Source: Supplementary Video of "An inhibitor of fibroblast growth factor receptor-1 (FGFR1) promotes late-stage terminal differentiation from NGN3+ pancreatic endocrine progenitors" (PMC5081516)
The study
The authors made human induced pluripotent stem cells with two knock-in fluorescent reporters (hIveNry cells), differentiate them in culture towards pancreatic endocrine cells, and use them to study signals controlling this differentiation.

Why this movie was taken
It is cited where the authors describe following the reporters live in differentiating cultures. Green is taken to be Venus, driven by the insulin (INS) promoter and marking insulin-producing cells; red is taken to be mCherry, driven by the neurogenin 3 (NGN3) promoter and marking endocrine progenitors. Yellow or orange indicates overlap of the two colours. Single panel, 91 frames; the printed clock runs from 0 to about 45 h, so about 30 min per frame. Date and time are at top left, elapsed time (days:hours:minutes:seconds) at top right. No scale is given. The clone, treatment and exact day of differentiation are not stated for the movie; the related text concerns days 14 to 21.

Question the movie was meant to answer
How do the red and green reporter signals in individual cells, and the numbers of cells carrying them, behave over time?

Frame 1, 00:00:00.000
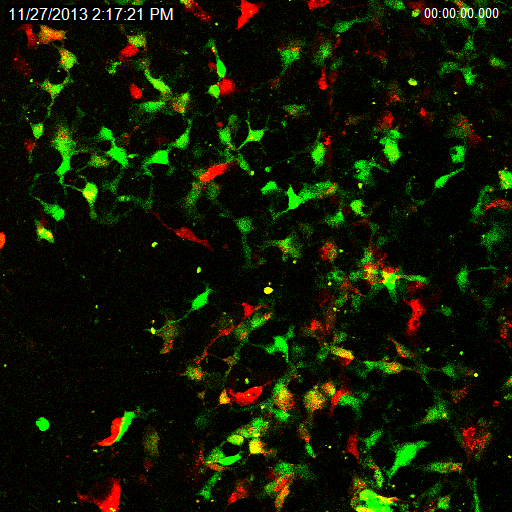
These are human iPSC-derived cells partway along the route to pancreatic endocrine cells. In the developing pancreas, a progenitor switches on the transcription factor NGN3 for a short time. NGN3 drives it toward endocrine fate, and NGN3 falls as hormone genes such as insulin come on. Here mCherry reports NGN3 promoter activity and Venus reports INS promoter activity, so a cell making this transition should pass from mCherry alone, through both, to Venus alone. Fluorescent proteins need time to mature and generally outlast their promoters, so a cell with both may already have shut NGN3 off. The movie asks whether individual cells follow that order and how the populations change.

The culture is already asynchronous: Venus-only cells are numerous, mCherry-only cells fewer, and cells with both sit among them, notably in the lower clusters, as expected if cells enter the pathway at different times. Some of this overlap could be stacked neighbours. Many labelled cells are spindle-shaped or branched, with thin processes reaching toward neighbours, so they are probably spread and perhaps motile rather than packed into islet-like balls. The dark areas may hold cells expressing neither reporter. Small, compact bodies bright in both channels are probably dead-cell remnants rather than transitioning cells.

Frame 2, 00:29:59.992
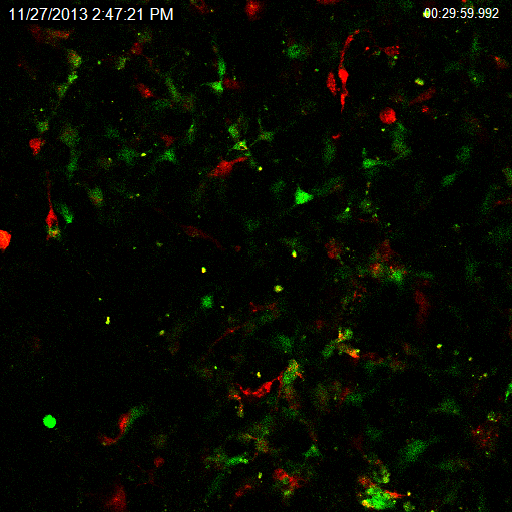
The cells have probably not switched off either gene in this half hour: the imaging plane appears to have shifted. Venus and mCherry both dim in most cells at once, although fluorescent proteins usually persist for many hours and the two promoters mark different stages. Debris and the round Venus body at the lower left stay bright, arguing against simple bleaching.

Meanwhile, strongly mCherry-positive cells with long processes appear near the top and at the left edge. Making that much new mature mCherry in 30 minutes is unlikely, so they were probably already labelled and lay at another depth, or moved in. The culture therefore seems to be several cells thick, and this slice cannot yet give reliable progenitor or insulin-cell numbers.

The large mCherry cell in the lower centre now looks thin and ragged, either from reshaping or from being sectioned elsewhere. An mCherry cell at the upper right looks round, perhaps for division, detachment or death; one frame cannot say. No cell can be followed from mCherry to Venus yet.

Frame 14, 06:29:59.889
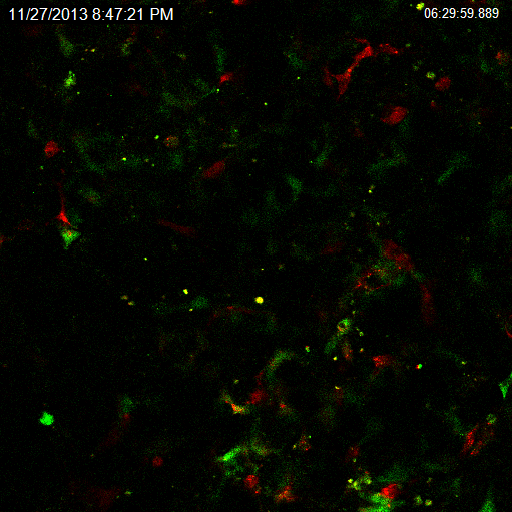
The NGN3-reporter cells are spending these six hours moving and reshaping, with no visible change of identity. The mCherry cell near the top starts as an upright spindle, then branches and stretches toward the upper right. The round mCherry cell below it stays single and lengthens with pointed ends, so it has re-spread, which makes death or a completed division unlikely. Such remodelling probably reflects actin-driven motility; in the embryo, NGN3-positive cells leave the epithelium as they differentiate.

Both cells remain mCherry-only, so this interval gives no sign of INS activation in either.

Many Venus cells fade, including the bright central one, which dims and changes shape while staying nearby. Drift in depth or bleaching could explain this as well as falling INS activity. At the left, however, a Venus cell touching a long-tailed mCherry cell becomes brighter and more angular, from new reporter or from entering focus. The mixed signal there could be overlap of the two cells.

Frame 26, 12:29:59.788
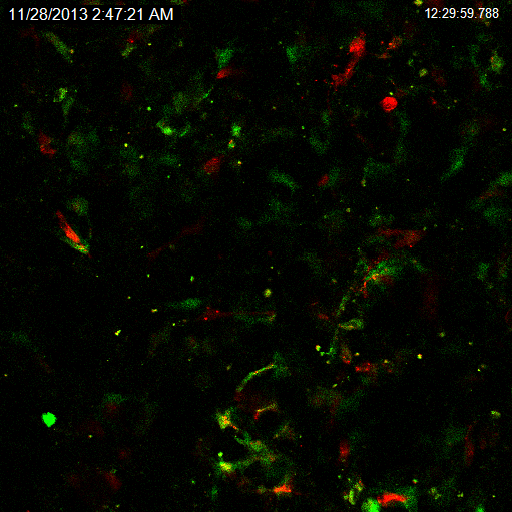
The cells keep crawling and reshaping, and endocrine cells in the lower half draw out into thin strands. The arched Venus cell in the lower centre narrows over several hours into a long process carrying a streak of mCherry, while the mCherry cell at its base fades. That could be one cell activating INS, but contact between the two or a change of depth explains it equally well.

The left-hand pair favours overlap: the mCherry cell moves onto its Venus neighbour, their signals mix, then two largely separate, parallel bodies emerge. The top mCherry cell retracts its branches into a spindle and remains mCherry-only, so NGN3-reporter signal can persist for at least twelve hours without detectable Venus.

The upper-right mCherry cell rounds again and stays round for about three hours without visible daughters or fragments. My earlier doubt about death was premature; loss of adhesion is also possible.

Several Venus cells brighten again, so their earlier dimming was probably partly focal drift rather than INS shutdown.

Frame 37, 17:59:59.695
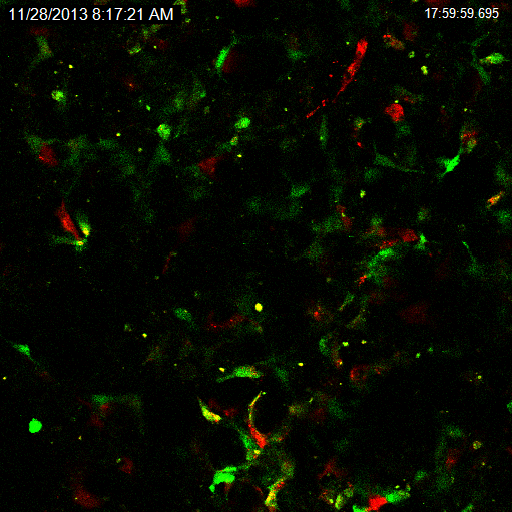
The endocrine cells keep changing shape, and one double-positive cell now shifts toward the INS reporter. At the bottom edge, an mCherry-rich cell with faint Venus becomes nearly equal in both: its Venus-to-mCherry brightness ratio goes from about 0.4 at 12.5 h to about 1 by 15 h, and both signals fill the same changing outline. That is the order expected as NGN3 gives way to INS. Most of the rise takes about an hour, fast for reporter build-up, so a Venus neighbour sliding over it is possible.

In the lower cluster, a compact cell holding mCherry and Venus draws out into a spindle over five hours, and the two signals move together, which favours one double-positive cell. Beside it, a short two-reporter strand forks briefly, then becomes a long curved process running into a bright mCherry body; this could be a transitioning cell, or a Venus process lying along a progenitor.

The arched Venus cell pulls away from the mCherry cell at its base and rounds up into a spindle, so contact explains part of their earlier mixing; small mCherry spots remain in it.

The top progenitor extends a long thin process and is still mCherry-only at eighteen hours. The rounded one becomes angular and stays intact, making death less likely.

Venus across the culture rises by about a quarter and mCherry by about an eighth while the round Venus body holds steady. Rising INS activity may contribute, alongside cells entering the plane.

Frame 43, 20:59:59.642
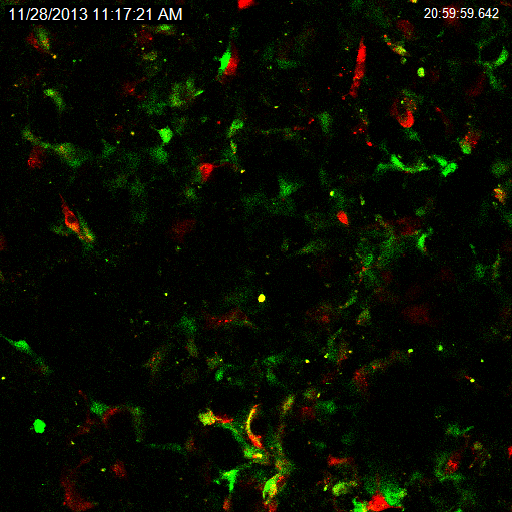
The top progenitor pulls in its long process over these three hours. The process separates into mCherry beads beyond the tip while the body shortens into a straight spindle, as when a migrating cell sheds or thins its trailing tail; a thin bridge could remain unseen. It is still mCherry-only at twenty-one hours.

In the lower cluster, the compact double-positive cell draws back from a spindle into a blunt body, and its two signals again change shape together. The curved strand beside it also keeps both reporters along its arc as it shortens and shifts, which leans toward one transitioning cell, though its lower end stays mCherry-dominated.

The formerly arched Venus cell fades out within about an hour and a half. That is too fast for ordinary Venus turnover, so it probably left the plane.

Near the upper right, a dim branched Venus cell brightens steadily while its Venus neighbour does not, so rising INS activity is possible, but local focus is not excluded. The bottom-edge cell edges further toward Venus, its ratio going from about 1.0 to 1.2, as a progenitor turning on INS would. Its mCherry now lies partly to one side of its Venus, however, so two touching cells remain possible.

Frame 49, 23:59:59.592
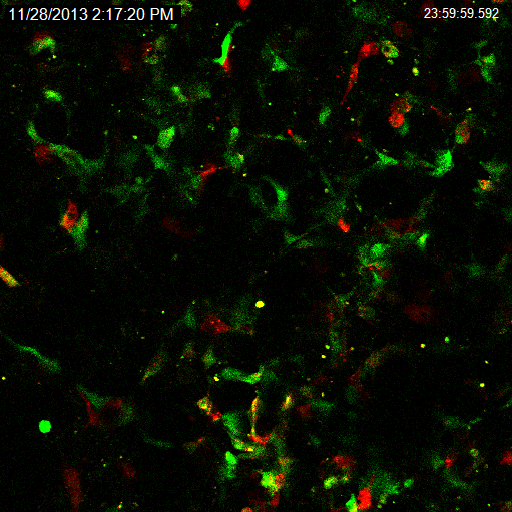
The top progenitor now moves its body rather than just reshaping. Over three hours mCherry gathers at its upper end while the lower end tapers into a thin tail, as when a migrating cell advances its nucleus and drags its rear. At twenty-four hours it has no clear Venus of its own, though it now meets a cell carrying both signals.

At the left, the mCherry cell shortens and its Venus neighbour stands out beside it, further support for overlap there. In the lower cluster, the curved two-reporter strand straightens with both signals along its length, strengthening the case for one double-positive cell; the mCherry at its base may be a separate neighbour. Another elongated two-reporter cell enters at the left edge, already labelled.

Near the upper right, the brighter Venus cell spreads into a broad, spiky body, while the strand joining it to its neighbour thins. Several Venus cells dim, then brighten; focus or rising INS activity could contribute. The bottom-edge cell becomes more Venus-weighted still, its ratio rising from about 1.2 to 1.5, while it keeps mCherry. No mCherry-only cell is seen gaining Venus.

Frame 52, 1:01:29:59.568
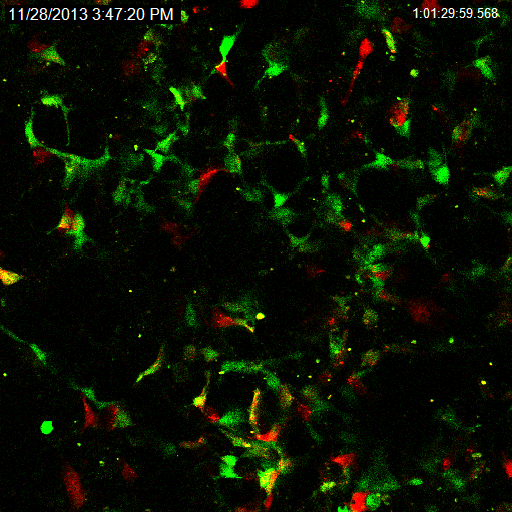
The endocrine cells go on crawling and trading contacts, and the touching pairs now separate enough to tell overlap from true co-expression. Near the top, the Venus cell pulls into a compact body while its mCherry partner emerges below with its own tail; mixed signal remains only where they meet, so these are probably two cells. The top progenitor has also parted from its two-reporter neighbour, and is still mCherry-only at 25.5 hours.

At the left, Venus inside the mCherry cell's outline rises from about a third of its mCherry to more than four fifths within 1.5 hours. Bright Venus patches press against it on two sides, so overlap probably explains much of this, but INS activation in that cell is possible.

In the lower cluster, the compact double-positive cell sends out a process containing both reporters. The curved strand keeps both signals as the mCherry body at its base broadens sideways, supporting two cells there.

Above that cluster, an mCherry cell's process gains Venus while its body does not. Newly made soluble Venus should fill both, so a neighbour's process is likelier than INS activation.

Many cells dim at first, then both reporters brighten together across the culture, which points to focus rather than gene switching.

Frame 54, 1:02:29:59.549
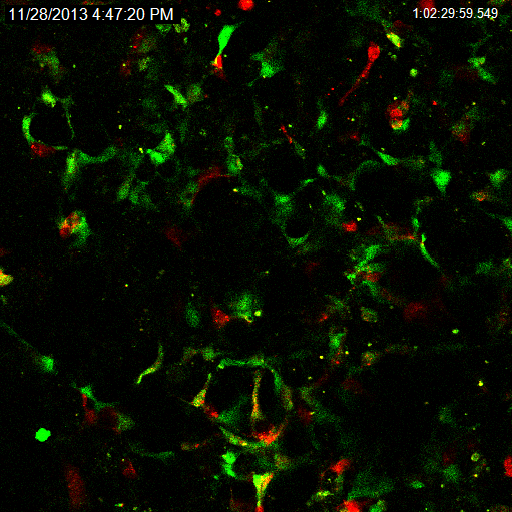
The endocrine cells keep pulling in and extending processes, fast enough to rearrange contacts within half an hour, and again no switch from mCherry to Venus is seen. Above the lower cluster, the mCherry cell now has a compact body, and most of the mixed process beside it has gone while Venus gathers in a cell just above. That supports my reading of a neighbour's process rather than INS activation.

In the lower cluster, the two-reporter strand thins into an upright cell, and its foot draws back from the mCherry body at its base. Both signals stay along its length, so this is probably one double-positive cell next to a separate progenitor.

At the right, a compact Venus cell stretches into a thin strand within 30 minutes, so insulin-reporter cells remain motile too. The top progenitor's body advances while its tail tip hardly moves, as if still attached; it is mCherry-only at 26.5 hours. The rounded mCherry cell below looks two-lobed over its Venus neighbour, but a dimmer mCherry body already lay against it before, so two touching cells are likelier than a division.

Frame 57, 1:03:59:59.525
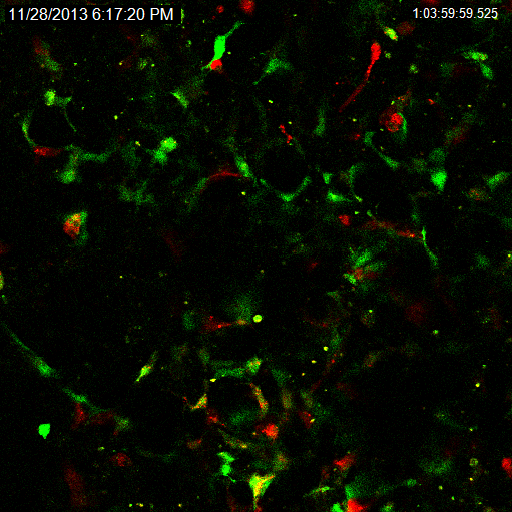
The endocrine cells keep remodelling their contacts, and several touching pairs come apart without either reporter changing. In the lower cluster, the mCherry body at the base contracts from a broad crescent into a compact wedge while the two-reporter strand shortens and tilts above it. The strand keeps both signals throughout, which strengthens the case for a double-positive cell beside a separate progenitor. The Venus arc beneath them thins and breaks up, by retraction or by leaving the plane.

Above the cluster, the mCherry cell stretches a process toward its Venus neighbour over about an hour; mixed signal appears only near the tip, so contact remains likelier than INS activation.

The bright rounded mCherry cell is a single body again, with Venus curved along its side and the dimmer mCherry body beside it, so its two lobes were two cells rather than daughters. The top progenitor barely advances, its tail still extended, and remains mCherry-only at 28 hours, so its movement is intermittent.

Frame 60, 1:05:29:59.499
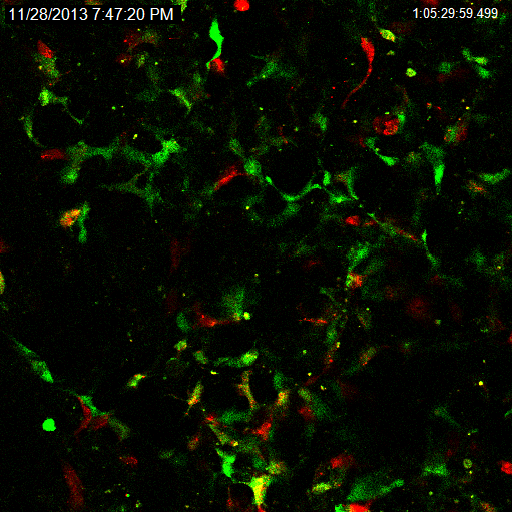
The endocrine cells are still moving against one another, and two touching pairs now separate further. At the left, Venus beside the mixed-signal cell draws out into its own upright strand, so that part belonged to a neighbour. The body left behind still carries both signals, so my pure-overlap reading may be too simple: it could be double-positive. Near the top, the Venus cell retracts its upper process and its body moves away from its mCherry partner, trailing a stretched neck. The partner stays mCherry-only, confirming two cells.

In the lower cluster, the two-reporter strand sprouts a short side branch and the compact double-positive cell puts out fine processes, both keeping both signals. A dim cell to their right brightens in both reporters mainly within the last half hour, when many Venus cells also sharpen, so focus is likelier than gene activation.

The top progenitor's body shifts sideways without moving farther from its nearly fixed tail tip, so it makes no net advance; it is mCherry-only at 29.5 hours.

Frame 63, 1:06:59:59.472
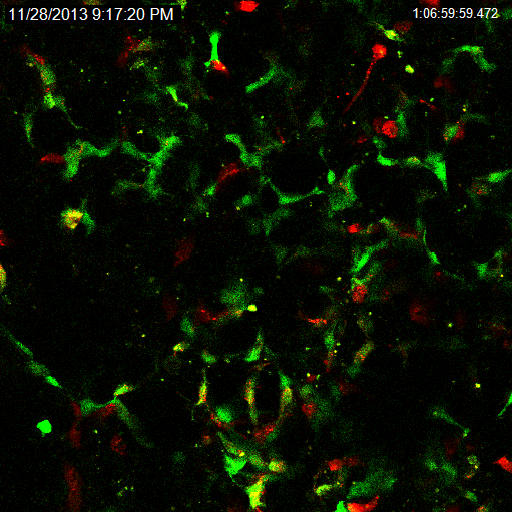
The endocrine cells are still migrating and forming new contacts, and double-positive cells do so too. A small cell carrying both reporters crawls steadily down toward the lower-left group and, by the end, touches a Venus cell there through a short process. It travels as a unit with both signals, so it is probably genuinely double-positive. That Venus cell, or one adjoining it, extends a long tail.

In the lower cluster, the compact double-positive cell stretches into an upright spindle. The two-reporter strand lengthens beside it and loses its side branch; both keep both signals.

At the left, the mixed-signal cell shifts gradually toward Venus. That could be rising INS activity, but its Venus neighbour folds back against it as it shifts, so overlap remains possible and this is only a candidate transition.

The top progenitor's body rounds up and moves farther from its nearly fixed tail tip, straightening the tail as if under tension. It remains mCherry-only at 31 hours.

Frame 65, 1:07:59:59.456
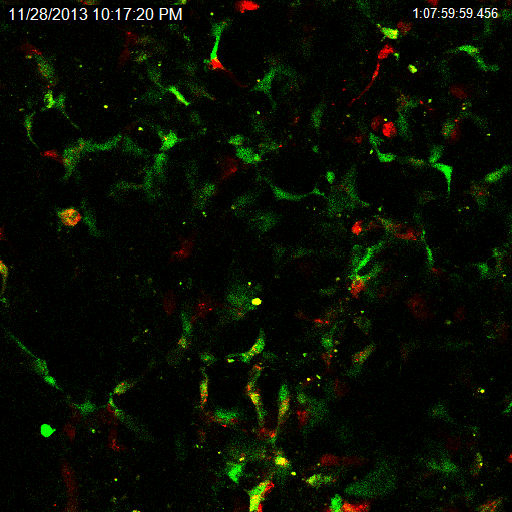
The endocrine cells keep reshaping, and the candidate transition at the left only partly holds up. That cell rounds up, its Venus neighbour lies apart and fainter, and its signal swings back toward mCherry: the Venus-to-mCherry ratio falls from about 1 to 0.55. Overlap therefore probably supplied part of the earlier peak. The isolated body still holds Venus well above its surroundings, whereas it had almost none in the first hours, so this progenitor may have acquired INS activity and become double-positive. Several other double-positive cells also look more mCherry-weighted while many Venus cells dim, so focus or detection is likelier than NGN3 reactivation.

In the lower cluster, the two-reporter strand kinks and lengthens, keeping both signals. The Venus cell above it stretches and now shows mCherry spots, perhaps residual reporter exposed by a depth change, or a neighbour's process.

The top progenitor's round body elongates, and its tail bends and shortens slightly as the tip draws in, as if its rear attachment were loosening. It is still mCherry-only at 32 hours. The mCherry cell in the nearby pair extends a new thin process away from its Venus partner, so progenitors still probe their surroundings.

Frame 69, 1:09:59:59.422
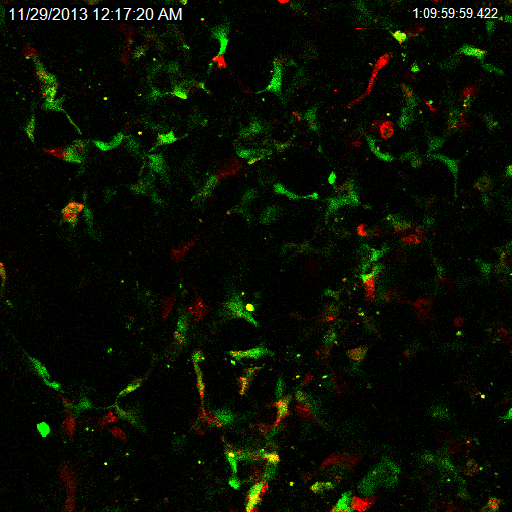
The double-positive cells remodel in opposite directions, with no sustained switch between reporters. In the lower cluster, the long two-reporter strand loses its lower reach within two hours and contracts into a short hooked body, parting from the mCherry body at its base. To its left, the formerly compact double-positive cell, now a spindle, does the reverse, drawing out into a thin process that reaches a neighbouring mCherry-rich patch. Both keep both signals, as expected if long-lived reporters are carried along by cytoskeletal reshaping.

The two-reporter cell on the right of the strand widens and extends an mCherry-rich process toward the base, while Venus above it becomes more distinct, so that part may be a neighbour. The Venus cell above the strand swings from oblique to flat; its mCherry spots travel with it, favouring residual reporter inside it over a neighbour's process.

The top progenitor's body now starts to draw back toward its tail, which thickens as the cell becomes a spindle. The tip itself stays almost fixed, so my suggestion that its rear was loosening looks premature. It is still mCherry-only at 34 hours.

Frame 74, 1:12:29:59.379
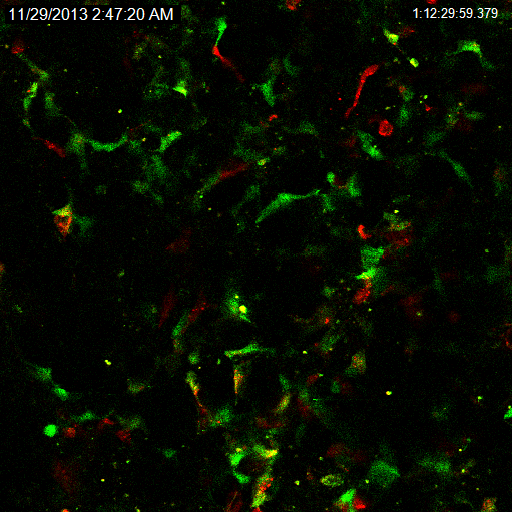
The endocrine cells are still motile, and the insulin-reporter cells show it best. The curved central Venus cell extends a long, broad process toward a dim Venus patch over about two hours. Part of that process may be the dim cell joining it or entering focus.

The top progenitor changes direction: its body goes on drawing back while the formerly fixed tail tip now pushes outward, so the whole cell slides tail-first. My "trailing tail" reading now looks too simple, as either end can probably lead. It remains mCherry-only at 36.5 hours.

At the left edge, the mixed-signal cell resolves into a Venus cap above an mCherry-rich body. Two soluble reporters should spread together, so the cap is probably a separate Venus neighbour. The body below still holds weaker Venus, about 0.4 of its mCherry, so it may be double-positive in its own right. Above it, the mCherry cell stretches and parts from its Venus neighbour.

In the lower cluster, the hooked two-reporter cell straightens into a tapered spindle and its left neighbour shortens from above; both keep both signals. No mCherry-to-Venus switch is visible.

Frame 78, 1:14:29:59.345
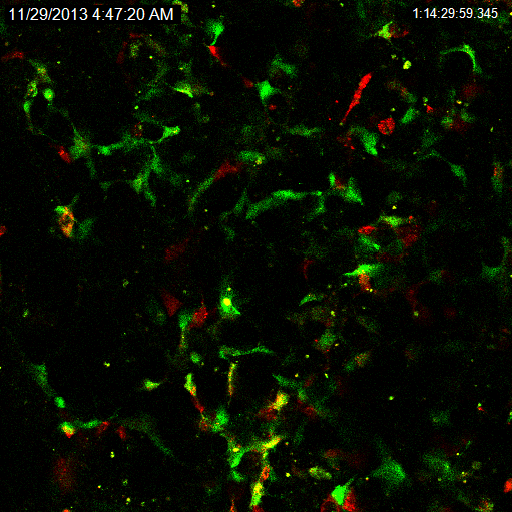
The endocrine cells keep making and losing contacts, and a long-static Venus body is now lost. At the lower left, the round, very bright Venus body that had barely moved shifts about two of its own widths within 1.5 hours onto an mCherry neighbour, where the signals mix. By 38.5 hours most of its bright core is gone. It could be a dead or rounded-off cell being taken up or breaking down, but leaving the plane is not excluded; no dye here reports death or uptake. Nearby, a faint Venus cell extends a long tail.

Above the lower cluster, a Venus cell's two-reporter process seems to join a small two-reporter cell by a thin bridge at about 38 hours. Half an hour later the bridge is gone and the small cell is compact with a short point, so one or both probably retracted, although it could have left the plane.

The top progenitor loses its bulbous end and slides farther tail-first, supporting its reversal; it is still mCherry-only at 38.5 hours. The left-edge pair alternates between mixed and separate signals, leaving co-expression there unresolved. Many branched Venus cells sharpen together, more likely from focus than INS activation.

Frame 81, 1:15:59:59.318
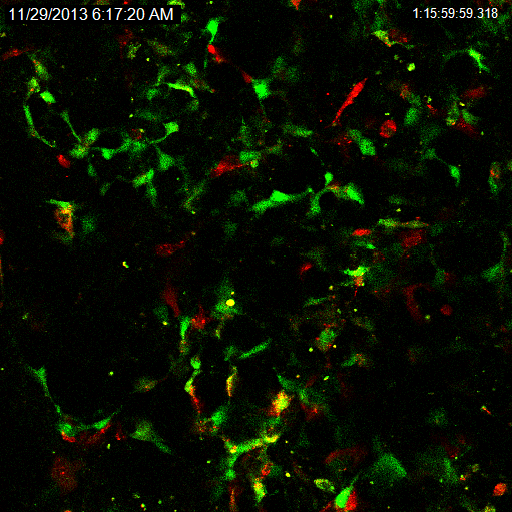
The endocrine cells keep reshaping, and several touching pairs separate enough to show which signals belong to which cell. At the lower left, the round Venus body's bright core disappears altogether by 40 hours, which continues its loss over the mCherry cell. A fainter Venus cell now lies above an mCherry crescent there, so the remaining signals belong to two neighbours. In the upper centre, the Venus strand that seemed continuous with an mCherry body is parted from it by a gap, so these are probably two cells. That mCherry cell now shows a fine process running beneath another Venus neighbour.

The curved central Venus cell gathers into a bright body with a thinner process on each side. Its right-hand process now ends beside a distinct Venus cell, which suggests that neighbour accounted for part of the earlier long extension. Near the centre, a curved mCherry cell contracts into a compact body and stays mCherry-only.

The top progenitor slides a little farther tail-first and remains mCherry-only at 40 hours. Many upper Venus cells sharpen together at the end, probably from focus. No reporter switch is visible.

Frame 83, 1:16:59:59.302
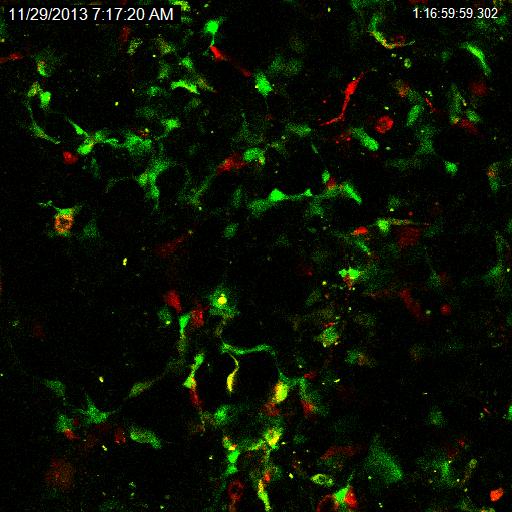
The endocrine cells are extending processes toward one another and building a temporary network. In the lower cluster, the Venus rod flattens within half an hour and meets a small Venus patch at its left. Its other end then bends down to the Venus process above the right-hand double-positive cell. The tapered two-reporter spindle sends a thin, curved process, carrying both signals, up to the rod's left end. Contact, rather than cytoplasmic continuity, is all this shows.

The right-hand double-positive cell looks more Venus-weighted as an mCherry body becomes distinct below it. A neighbour probably contributed some of its mCherry, so this is not clear evidence of maturation.

At the lower left, a Venus cell loses its long tail within half an hour, by retraction or leaving the plane, while a faint two-reporter spindle lengthens toward the group.

The top progenitor pushes a long, bent process from its leading tail, as if probing before its body follows. It remains mCherry-only at 41 hours.

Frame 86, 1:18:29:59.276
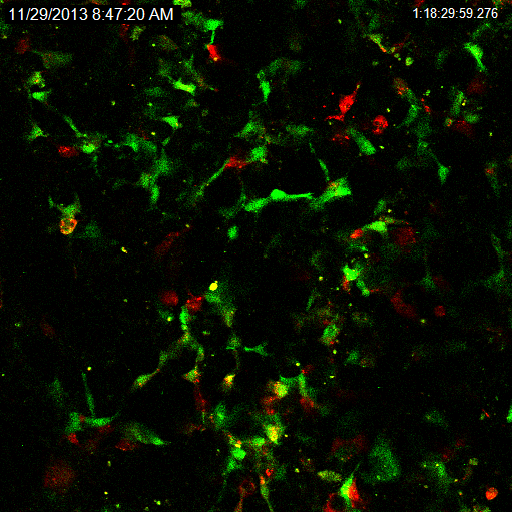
The network in the lower cluster is rebuilt rather than kept, so these contacts are short-lived. Within 90 minutes the Venus rod shortens away from the neighbours it had met at both ends. To its left, new links form: the formerly compact double-positive cell and a farther two-reporter spindle both join a Venus chain running down from the cell above. The tapered two-reporter spindle draws its bright body into a short wedge beneath a thin thread. It keeps both signals, which fits cytoskeletal retraction rather than a change in gene activity.

The top progenitor's body now moves down toward its leading process while its rear draws in, supporting my suggestion that the process probed first. The process also shortens, so the cell becomes stubby, with mCherry specks nearby that could be shed fragments or retraction remnants. It is still mCherry-only at 42.5 hours.

At the left, the Venus cap becomes a branched cell above a body that retains both signals, making a double-positive cell beside a Venus neighbour likelier again. In the upper centre, the Venus strand touches the mCherry body once more without Venus filling it, so contact remains likelier than INS activation.

